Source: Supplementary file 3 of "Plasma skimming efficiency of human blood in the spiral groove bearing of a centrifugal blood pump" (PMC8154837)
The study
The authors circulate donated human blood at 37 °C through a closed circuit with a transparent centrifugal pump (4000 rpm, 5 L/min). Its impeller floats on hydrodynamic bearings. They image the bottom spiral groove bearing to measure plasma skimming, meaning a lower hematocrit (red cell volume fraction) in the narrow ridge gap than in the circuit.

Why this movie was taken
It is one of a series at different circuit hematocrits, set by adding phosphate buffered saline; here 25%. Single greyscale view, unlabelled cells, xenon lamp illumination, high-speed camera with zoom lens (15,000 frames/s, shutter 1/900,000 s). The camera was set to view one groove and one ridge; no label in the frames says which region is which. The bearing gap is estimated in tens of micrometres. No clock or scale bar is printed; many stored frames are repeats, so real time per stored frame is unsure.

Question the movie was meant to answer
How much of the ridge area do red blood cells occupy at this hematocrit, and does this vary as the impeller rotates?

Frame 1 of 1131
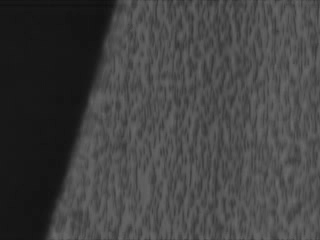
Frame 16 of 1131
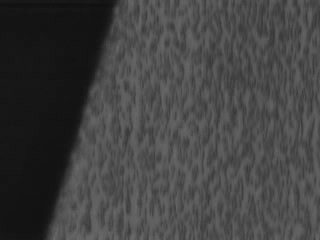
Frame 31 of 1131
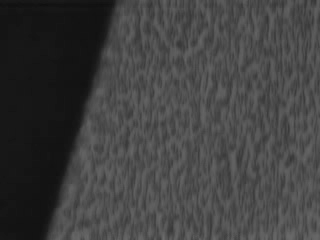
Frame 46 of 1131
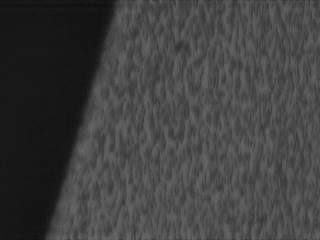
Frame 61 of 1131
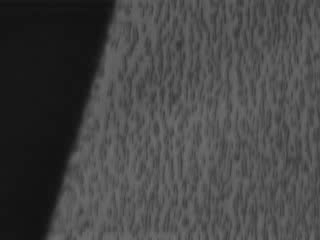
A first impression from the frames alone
Red cell coverage seems to follow a once-per-turn envelope plus about six smaller swings per turn. In the frames the deep clearings sit near 65, 260 and 325 and return one rotation (376 stored frames) later. Milder pale phases, such as 129, fall between them. These positions lie close to multiples of one sixth of a turn (about 63 stored frames). The deep ones cluster in one part of the turn, and the crowded stretch (about 150-240, 525-605, 900-985) fills another. My inference is that two causes add together. Tilt or runout of the impeller would set the slow envelope. Something repeated six times around the impeller, or a vane-linked pressure pulse, would set the fast swings. If so, the bearing doses the ridge with red cells several times per turn, and a time-averaged plasma skimming value would hide brief cell-rich phases.

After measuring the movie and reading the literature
Red cells pulse with the six-vaned impeller
In the thin bearing film of a blood pump with a six-vaned impeller, red cell density swings in exact step with the rotation, with a strong six-per-turn rhythm on top of slower swings, although usually only four or five of the six clearings in a turn stand out; why it happens was not tested.

What cannot be tested comes first. There is no cell-free movie, no second speed or vane number, and no gap reading, so the cause of this rhythm stays inferred.

What is seen is firm. In the 25% movie the ridge film brightens when red cells thin out, and the pattern repeats every turn (376 stored frames, r=0.97). One cycle per turn holds 0.28 of the variance, two hold 0.17 and six hold 0.38, while non-integer orders stay at or below 0.004. The swing is as large beside the groove as far from it.

Across all six movies, six-per-turn is the strongest order of brightness in 11 of 18 turns and the strongest overtone in 15 of 18. The three turns at 10% hematocrit go against it. Nor are there six tidy clearings: only four or five per turn stand out as separate peaks, in every turn, though all sit close to the expected 60-degree positions.

Brightness alone could mislead, because the pump is transparent and marks on the rotor sweep past. Counting cells settles the main point where cells can be counted. At 10, 15 and 20%, six-per-turn is the strongest order of cell count in 9 of 9 turns. With static marks removed, the turn-averaged count at 10% runs from 2 to 265 per field, and nearly bare and crowded films are plain to the eye. At 25-35% cells overlap and counting fails, so there the claim rests on the shared waveform (r=0.98-0.99 between movies, and 0.91 with the 10% movie). A small optical share remains possible: 0.08 of mean brightness variance stays at six-per-turn after removing cell count.

Why six? The Methods give the impeller six vanes. Pressure pulses from the vanes, or a six-fold uneven lower plate, would fit. Strong twice-per-turn and fine rotor-locked structure leave room for plain surface irregularity, and six movies of one impeller are one case, not six. I put the vanes at 0.6. Tilt or runout for the slow part is plausible and untested. The near-emptying of the film suggests that cell entry varies, not only film thickness.

The source paper, whose five figures I opened, plots occupancy against rotational phase, notes 'significant variations' and averages them. It does not mention a six-fold part. The Fig. 3 dips did not overlay the movie traces exactly by eye. A later study (PMC11345322) shows occupancy over time without harmonics in the text I read. What is left as new is modest: the six-fold component, its likely vane origin, and its survival in brightness at 35%, where occupancy is saturated.

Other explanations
1. Optical pattern (vanes seen through the clear impeller, surface reflectance). FOR: clear plastic pump; rotor marks and shading pass at fixed angles; the bright level (99th percentile) carries 6x of 0.16-0.41 at 15-35%, where film cells and light cannot be separated; residual 6x of 0.08 in mean brightness at 10 and 15% after removing count, and 0.09 in the 99th percentile at 10%. AGAINST: countable cells vanish and return; at 10% the bright level has raw 6x of only 0.04. Main cause 0.03; minor contribution 0.5.
2. Lamp or mains ripple. FOR: 6x is 400 Hz, a multiple of 50 Hz. AGAINST: cell numbers change; 6x phase relative to 1x is 101-119 deg in five movies (193 at 10%, out of line). 0.01.
3. Repeated or spliced frames. AGAINST: none among kept frames; fresh cell pattern each turn. 0.01.
4. Free whirl or random clustering. AGAINST: non-integer orders nearly empty in all six movies. 0.01.
5. An irregular impeller surface or another six-fold part (for example magnet seats; not described in the text read), not vanes. FOR: fine rotor-locked detail, strong 2x, only 4-5 clear dips, 1 in 11 chance. AGAINST: near 60-degree spacing, 7x near zero at high hematocrit. 0.35.
6. Film thickness alone at constant ridge hematocrit. FOR: isolated cells show little shape change that would reveal the cause (aspect ratio 2.94 to 3.12 at 10%; inconclusive). AGAINST: count falls nearly to zero. 0.1.

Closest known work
PMC8154837 (source, opened; nearest): same movies and phase-resolved occupancy already plotted. What is left as new: the 6x component, its link to the six vanes (inferred), and its persistence in brightness where occupancy saturates.
PMC11345322 (opened; figures not viewed): similar imaging, three gap sensors, occupancy over 100 ms at 1% hematocrit; the text read has no rotation harmonics or vane link.
PMC6589295 (abstract opening only): simulated pulsatile flow changes bearing force; no cells.
Earlier Murashige and Sakota papers at 1% hematocrit are cited but were not found by my searches and may contain phase traces. Vane-passing pressure pulses in centrifugal pumps are established knowledge.

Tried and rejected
Six separable clearings in each turn: not upheld, 4-5 in 18 of 18 turns at 0.5 sd prominence. '6x is always the strongest rhythm': not upheld for brightness, 11 of 18 turns. Pure 1x+6x model: rejected, 2x holds 0.10-0.21. Local coverage and count at 25-35%: saturate. Isolated-cell shape as gap gauge: inconclusive. First coverage script returned nothing, replaced in a check. Digitising Fig. 3: file not in the sandbox. Eight searches found no vane-locked cell density in a bearing.

